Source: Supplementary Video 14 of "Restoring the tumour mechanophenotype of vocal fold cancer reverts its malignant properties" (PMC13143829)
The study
The authors compare patient-derived vocal fold cancer cells from an early, mobile-stage tumour (T1, UT-SCC-11) and an advanced, fixed-stage tumour (T3, UT-SCC-103) with non-cancerous HaCaT keratinocytes, examining how the cells attach to matrix and to each other, move and respond to mechanical stimuli.

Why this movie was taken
It is one of a set testing the function of laminin-binding integrins in sparse cell clusters. T1 cells grow as small colonies on plastic coated with collagen I and fibronectin. At 17 h the medium is supplemented with function-blocking antibodies against integrins α3 (P1B5) and α6 (P5G10), 10 µg/ml. Single panel, label-free greyscale Incucyte S3 imaging at ×20, no fluorescent marker. One image every 60 min; the caption says 23 h, but about 40 distinct frames suggest this may be 17 h before plus 23 h after addition (unsure). No clock or scale bar is visible in the two frames supplied.

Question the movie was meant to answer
Does blocking integrins α3 and α6 together change the shape, edges, contacts or movement of T1 cells in colonies, and if so how?

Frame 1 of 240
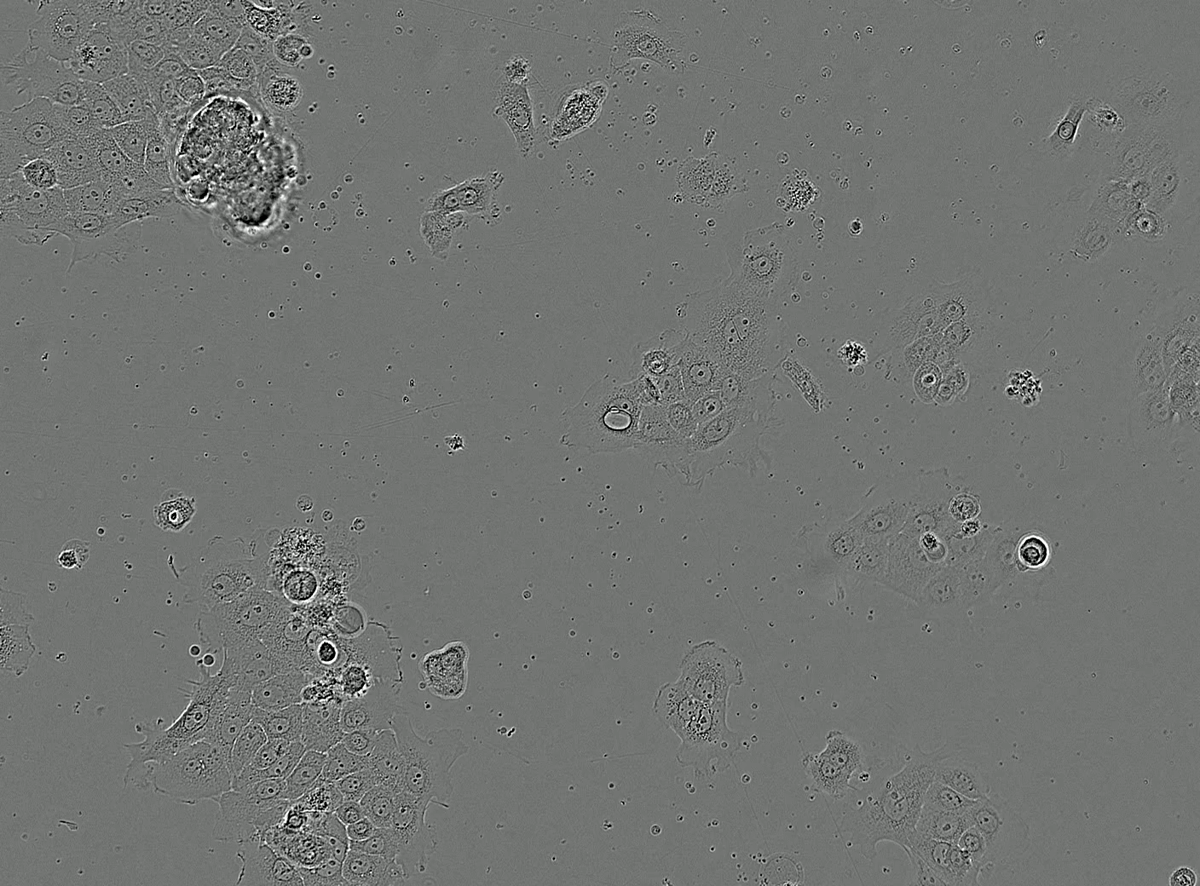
T1 cells have attached, spread and assembled into small epithelial colonies, balancing adhesion to the substrate against adhesion to each other. Inside the larger colonies the cells are packed as polygons with continuous borders, while cells at free margins extend broad, thin lamellae. One elongated edge cell in the large lower colony carries spiky projections, either protrusions or retraction fibres; a single frame cannot tell which. Isolated cells and pairs lie between colonies, so contact with neighbours varies widely.

In other epithelial cells, α2β1 grips collagen I, and α5β1 and αv integrins grip fibronectin. The coating supplies both but no laminin, so α3β1 and α6 integrins probably depend on laminin, such as laminin-332, that the cells deposit themselves. α3β1 links it to actin and guides spreading and migration; α6β4 links it to keratin in hemidesmosomes. Blocking α3 and α6 together asks what this self-made anchorage adds when the coating's ligands remain available.

This is probably the untreated state, if recording began before the 17 h addition. Some cells are already in trouble: blebbed, fragmented clumps look like dying cells, and a thick multicellular aggregate sits beside the upper colony. Smooth round cells could be mitotic or detaching. Such rounding later cannot automatically be blamed on the antibodies.

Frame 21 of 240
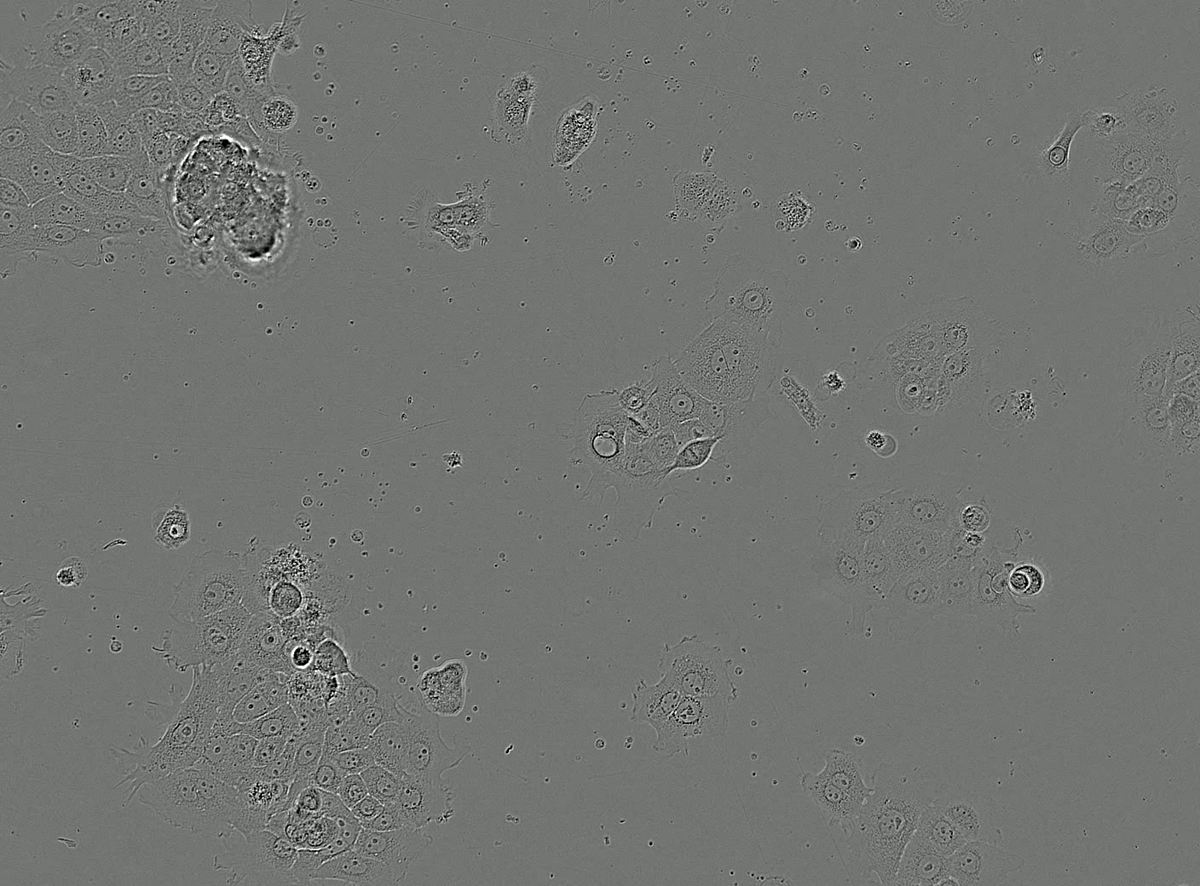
Over roughly two hours, the T1 cells keep remodelling their free edges while holding on to their neighbours. The polygonal borders inside the colonies persist, but some margins change character. The isolated pair beside the upper colony grows a comb of fine spikes within the first hour, then becomes more compact. The three-cell cluster does the opposite: its outline is ragged for a time, then thin lamella spreads around it again. A cell at the edge of the central colony is now a dense, narrow spindle.

Spikes around compacting cells suggest retraction fibres, membrane still held at old adhesion points as actomyosin pulls the rest inward. Some could still be new protrusions. Retraction is not general: the upper colony keeps a broad lamella at its lower margin.

With antibody due only at 17 h, this is baseline edge turnover, so spikes alone cannot mark integrin blockade. The refractile round cell beside the right-hand colony now looks like a crescent cupping a smaller round body. That could be one cell inside another, or a dying, fragmenting cell; division is less likely, because a ring within a ring was already there at the start.

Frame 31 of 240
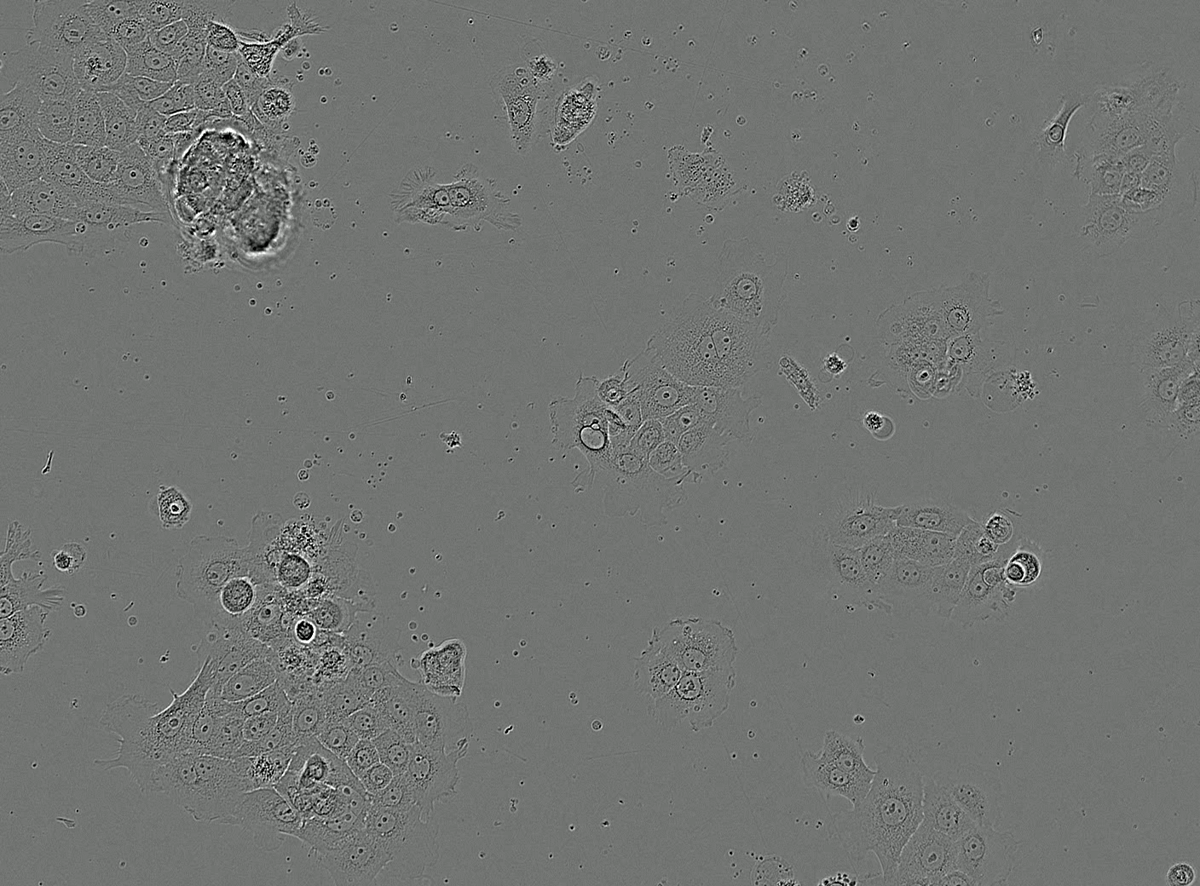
The T1 cells re-extend several edges that had pulled back, so the earlier compaction was partly reversible. Over about an hour, the spiky edge cell of the large lower colony pushes a broad, thin lamella out where its projections stood. The isolated pair spreads again, still fringed with spikes, while the three-cell cluster stays broadly spread with a smooth rim. The dense spindle on the central colony is gone, with flat cells now in its place. Probably branched actin is refilling these margins while fresh contacts form on the coating or on cell-made laminin.

Retraction continues elsewhere: the right-hand colony has tightened, with less spread membrane at its edges. Near the top of the lower colony, a flat cell has become a smooth sphere, most likely mitotic rounding, though detachment is possible. A dense cell nearby has flattened.

Polygonal contacts persist. This mixed, reversible behaviour is how these cells turn over their edges before any antibody, and it sets the variation against which a later effect must be judged.

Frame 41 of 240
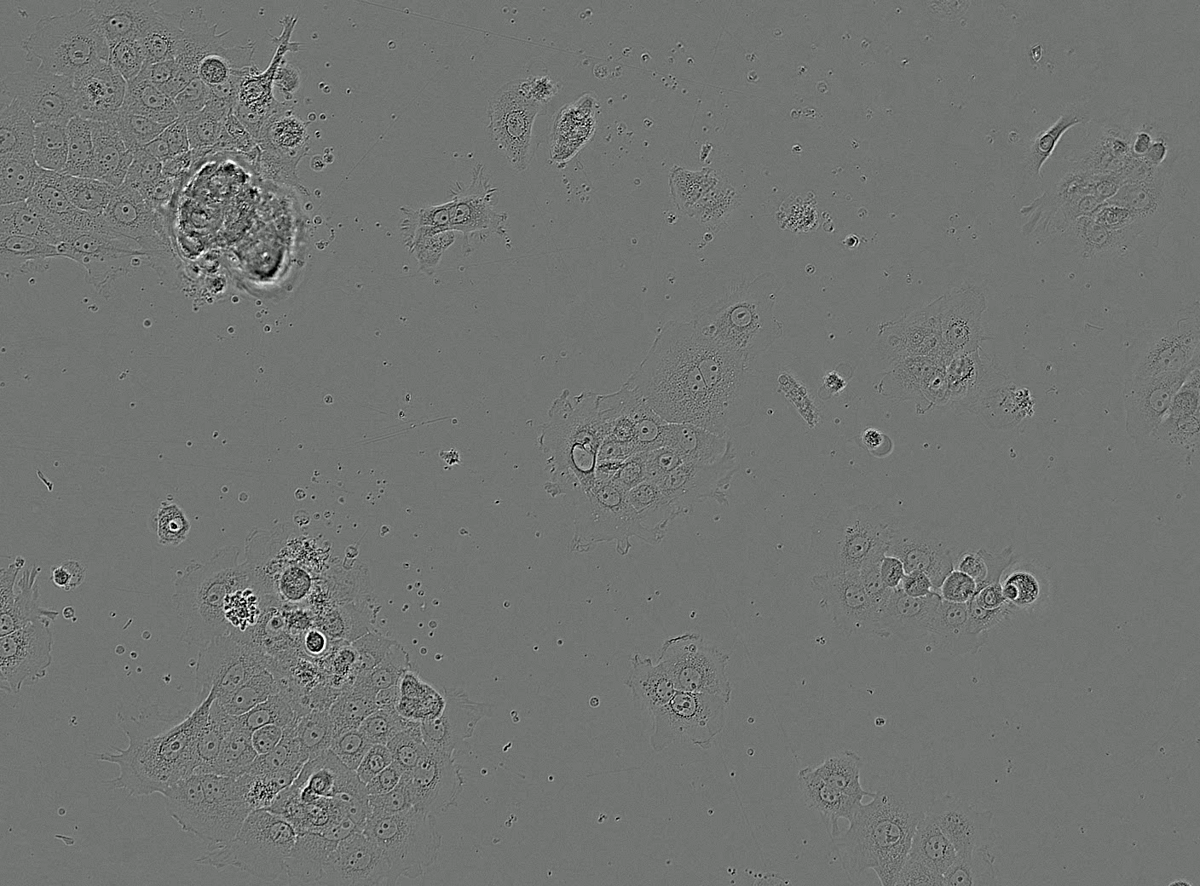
Over about an hour, the T1 cells redirect their edges rather than all retracting. The isolated pair shortens its comb of spikes on one side while pushing a lobe out below and a spiky extension at the opposite end. Probably protrusion shifts to new sites as actomyosin pulls the old ones in. The left edge cell of the central colony broadens into a fuller, scalloped lamella, so substrate grip is still being made.

The right-hand colony behaves differently: a row of its cells has become small, rounded and sharply outlined while flat neighbours stay spread. Division, local contraction or loosening from the substrate could each explain this; they remain in contact.

The smooth sphere noted near the top of the lower colony is probably now the blebbed clump at that position, which favours death over my earlier mitotic reading. A newly rounded cell in the upper colony may be entering mitosis. All of this precedes the antibody, so rounding, death and local contraction belong to the untreated culture.

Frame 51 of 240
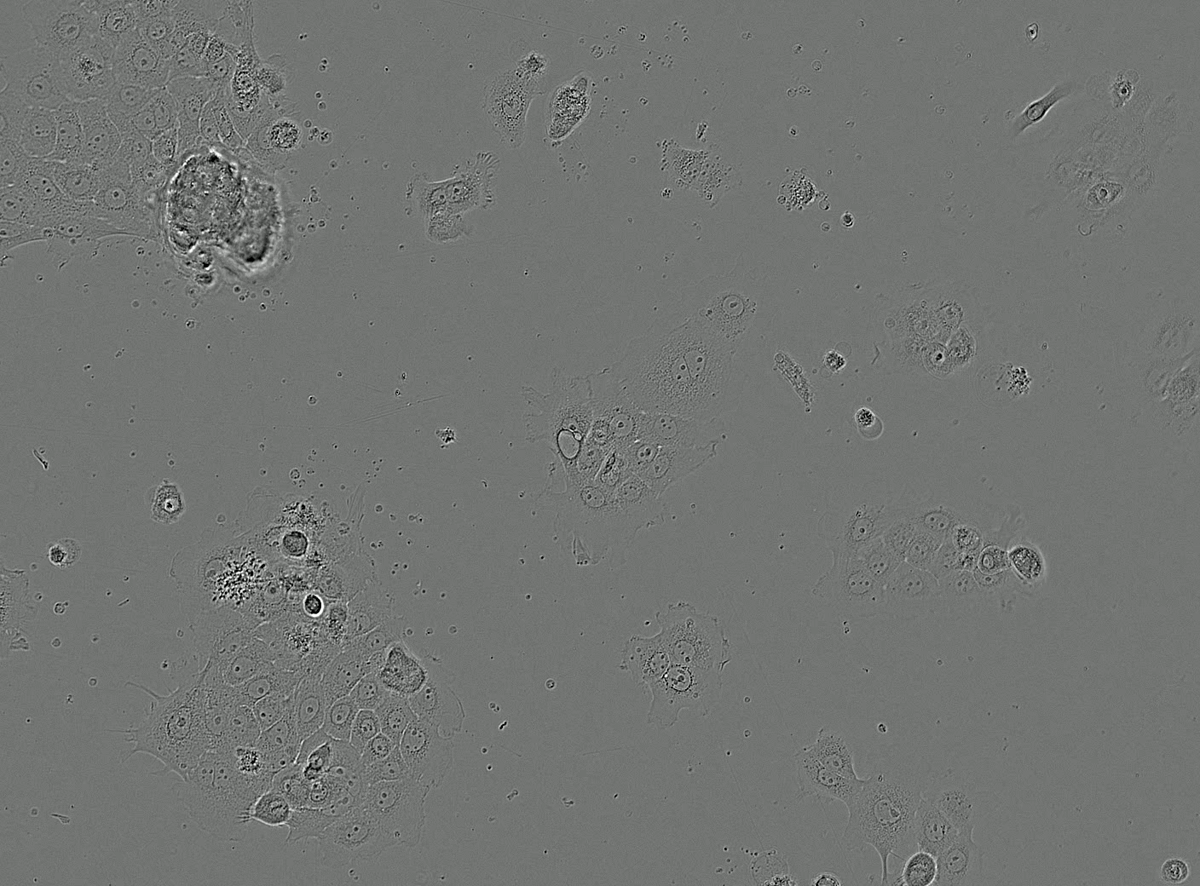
The T1 cells in the right-hand colony recover their spread shape: most of the small, sharply outlined cells flatten back into a polygonal sheet within about an hour, leaving dense, raised cells at the outer end. That weakens lasting loosening from the substrate as the explanation and fits re-spreading after division or local contraction, although the division itself was not caught.

Edges still change independently. The isolated cluster beside the upper colony draws in its spikes at one end and keeps a short comb along the other, probably as old adhesions release at different times. The large lower colony's spiky edge cell narrows into pointed projections again, whereas the central colony's left edge cell still holds a broad, ragged lamella.

The blebbed clump in the lower colony disperses into granular fragments, strengthening the death reading. The upper colony's rounded cell is no longer distinct, while newly rounded cells appear at the lower colony's margin and in the lower-right group. Cell-cell borders persist, and no colony-wide adhesion failure is evident.

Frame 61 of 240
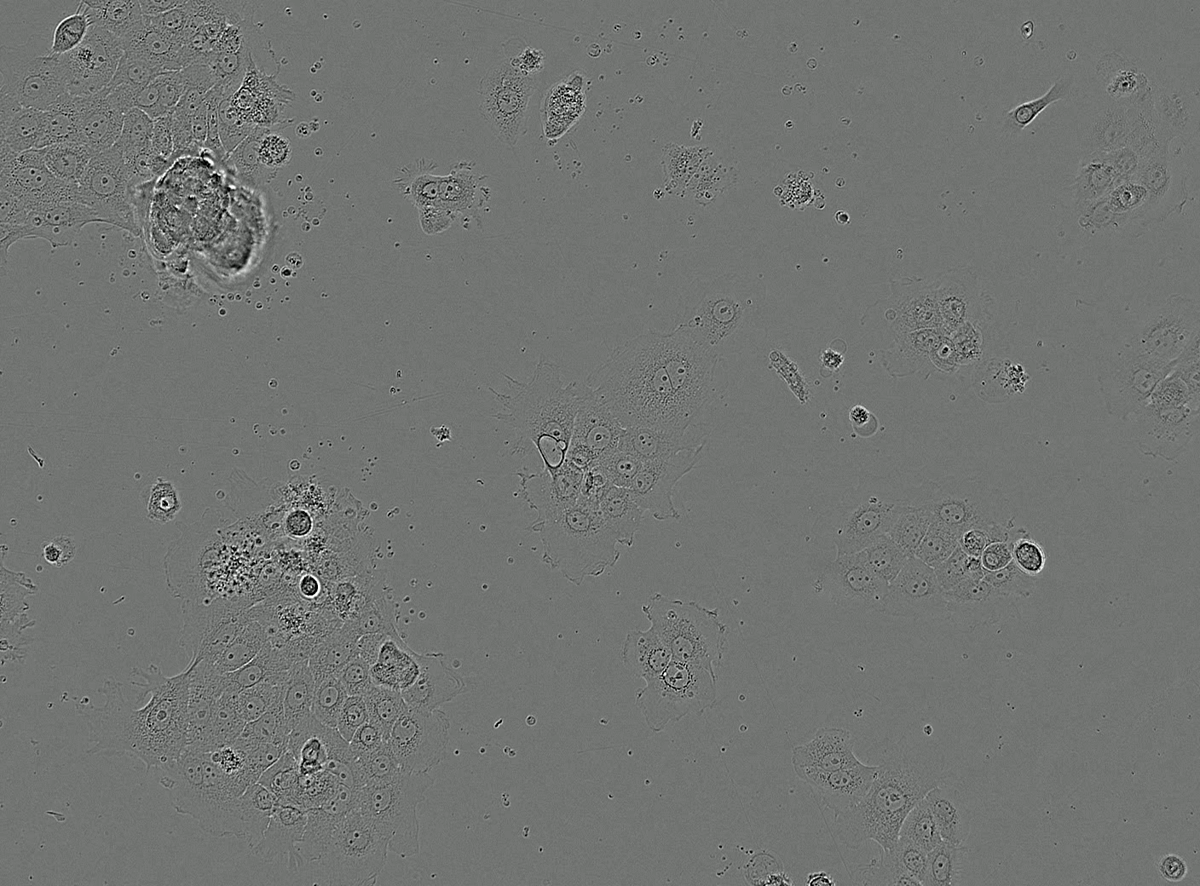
The T1 cells renew their substrate grip at several edges while staying joined as polygonal sheets. Over about an hour the large lower colony's edge cell swings back from pointed projections to a broad, ragged lamella, its second such cycle. The uppermost cell of the central colony flattens and widens, and the colony's lower margin becomes scalloped, as if held at discrete adhesions with contractile membrane between them. The isolated cluster extends its spiky fringe again, so the earlier partial withdrawal was not a lasting change of state.

The rounded cells at the lower colony's margin and in the lower-right group are replaced by flat cells, favouring mitosis followed by re-spreading over permanent detachment. The two dark spheres in the lower colony's debris stay round, which fits dying or loosened cells better. A new dense, lens-shaped cell appears in the upper colony.

Re-spreading shows that substrate adhesion works normally in these cells before the antibody. Scalloping at one margin also occurs without blockade, so a later effect must show as a common, lasting edge state rather than as isolated scallops.

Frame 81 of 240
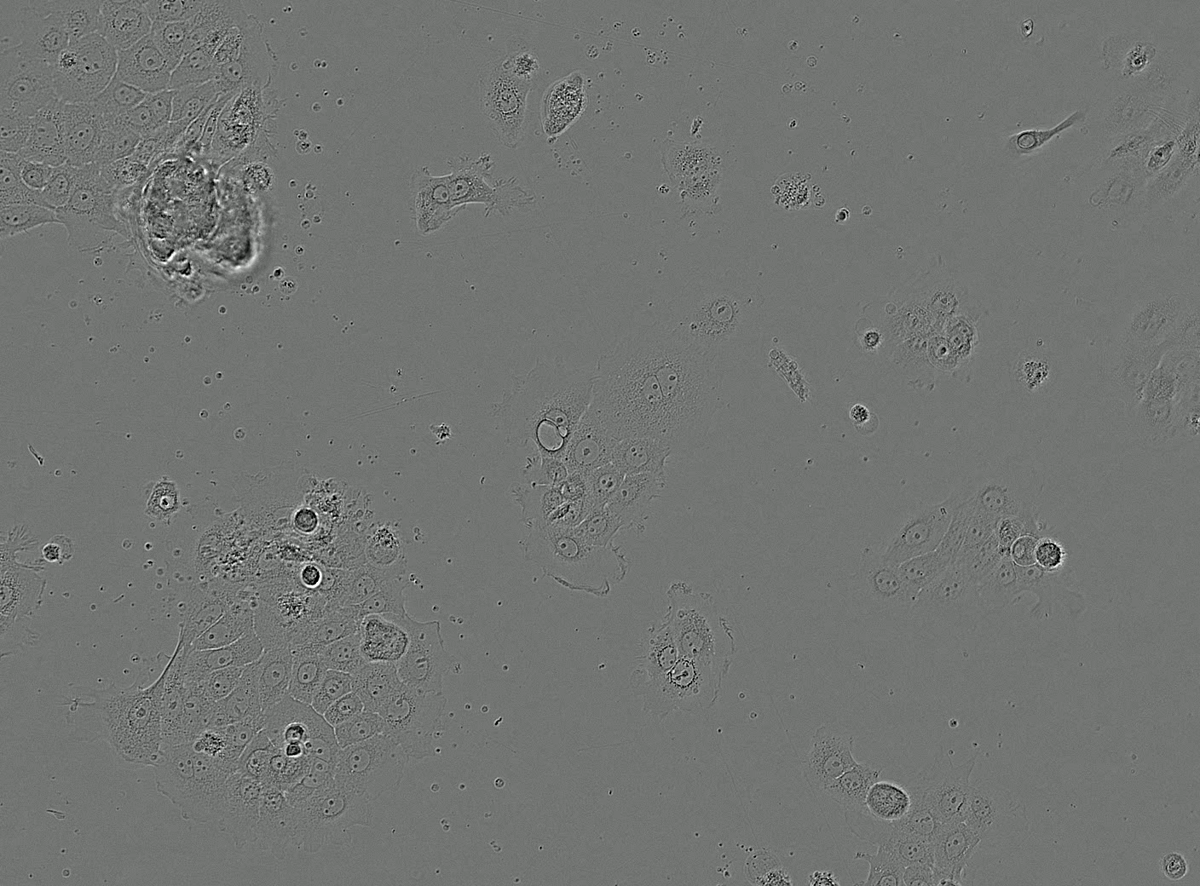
The T1 colonies keep proliferating on their substrate, and one division is now caught almost in full. In the upper colony, beside the aggregate, two rounded daughters sit joined at a narrow waist one hour into the interval; by the end, an hour later, two small flat cells lie there within the sheet. This strengthens the mitosis reading of earlier transient rounding. Such quick re-spreading means the daughters could rebuild matrix adhesions and stay in contact with neighbours. In the lower-right group another cell has newly rounded, perhaps entering mitosis, while the right-hand colony's outer cell stays round and granular, which fits loosening or death better.

Free edges keep cycling: the large lower colony's edge cell draws its ragged lamella back into pointed projections along a taut, straight margin, probably under actomyosin tension. The isolated cluster elongates with a spiky front, and the central colony loses much of its left lamella. Contacts hold through these baseline changes.

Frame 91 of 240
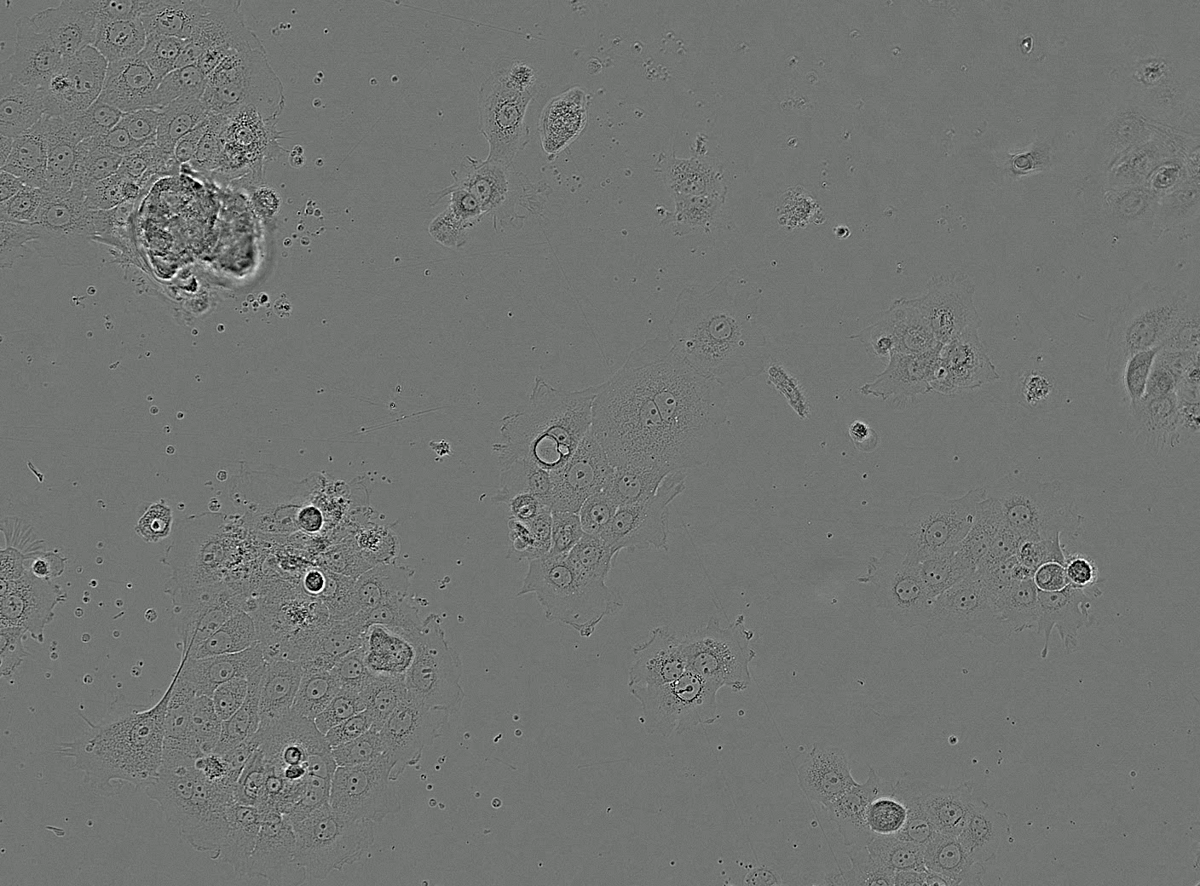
The T1 cells keep exploring with their free edges, and here that appears to join two separate units within about an hour. The single cell above the isolated pair draws out a tapered process that reaches the pair's upper cell, forming a chain. At the same time the pair gives up its spiky front, leaving thin fibres behind. The junction is probably being stabilised by cadherins, although overlap without adhesion is possible.

Other margins re-extend. The upper colony's outer edge refills with a broad, smooth lamella, and the central colony's left cell rebuilds the one it had lost. The small cluster above the right-hand colony spreads into angular cells. The spindle cell toward the upper right, by contrast, shortens into a compact, spiky form.

The lower-right group's rounded cell has stayed round, so mitosis there is less certain than I suggested. With antibody still about seven hours away, this shows untreated T1 cells making new contacts and spreading readily.

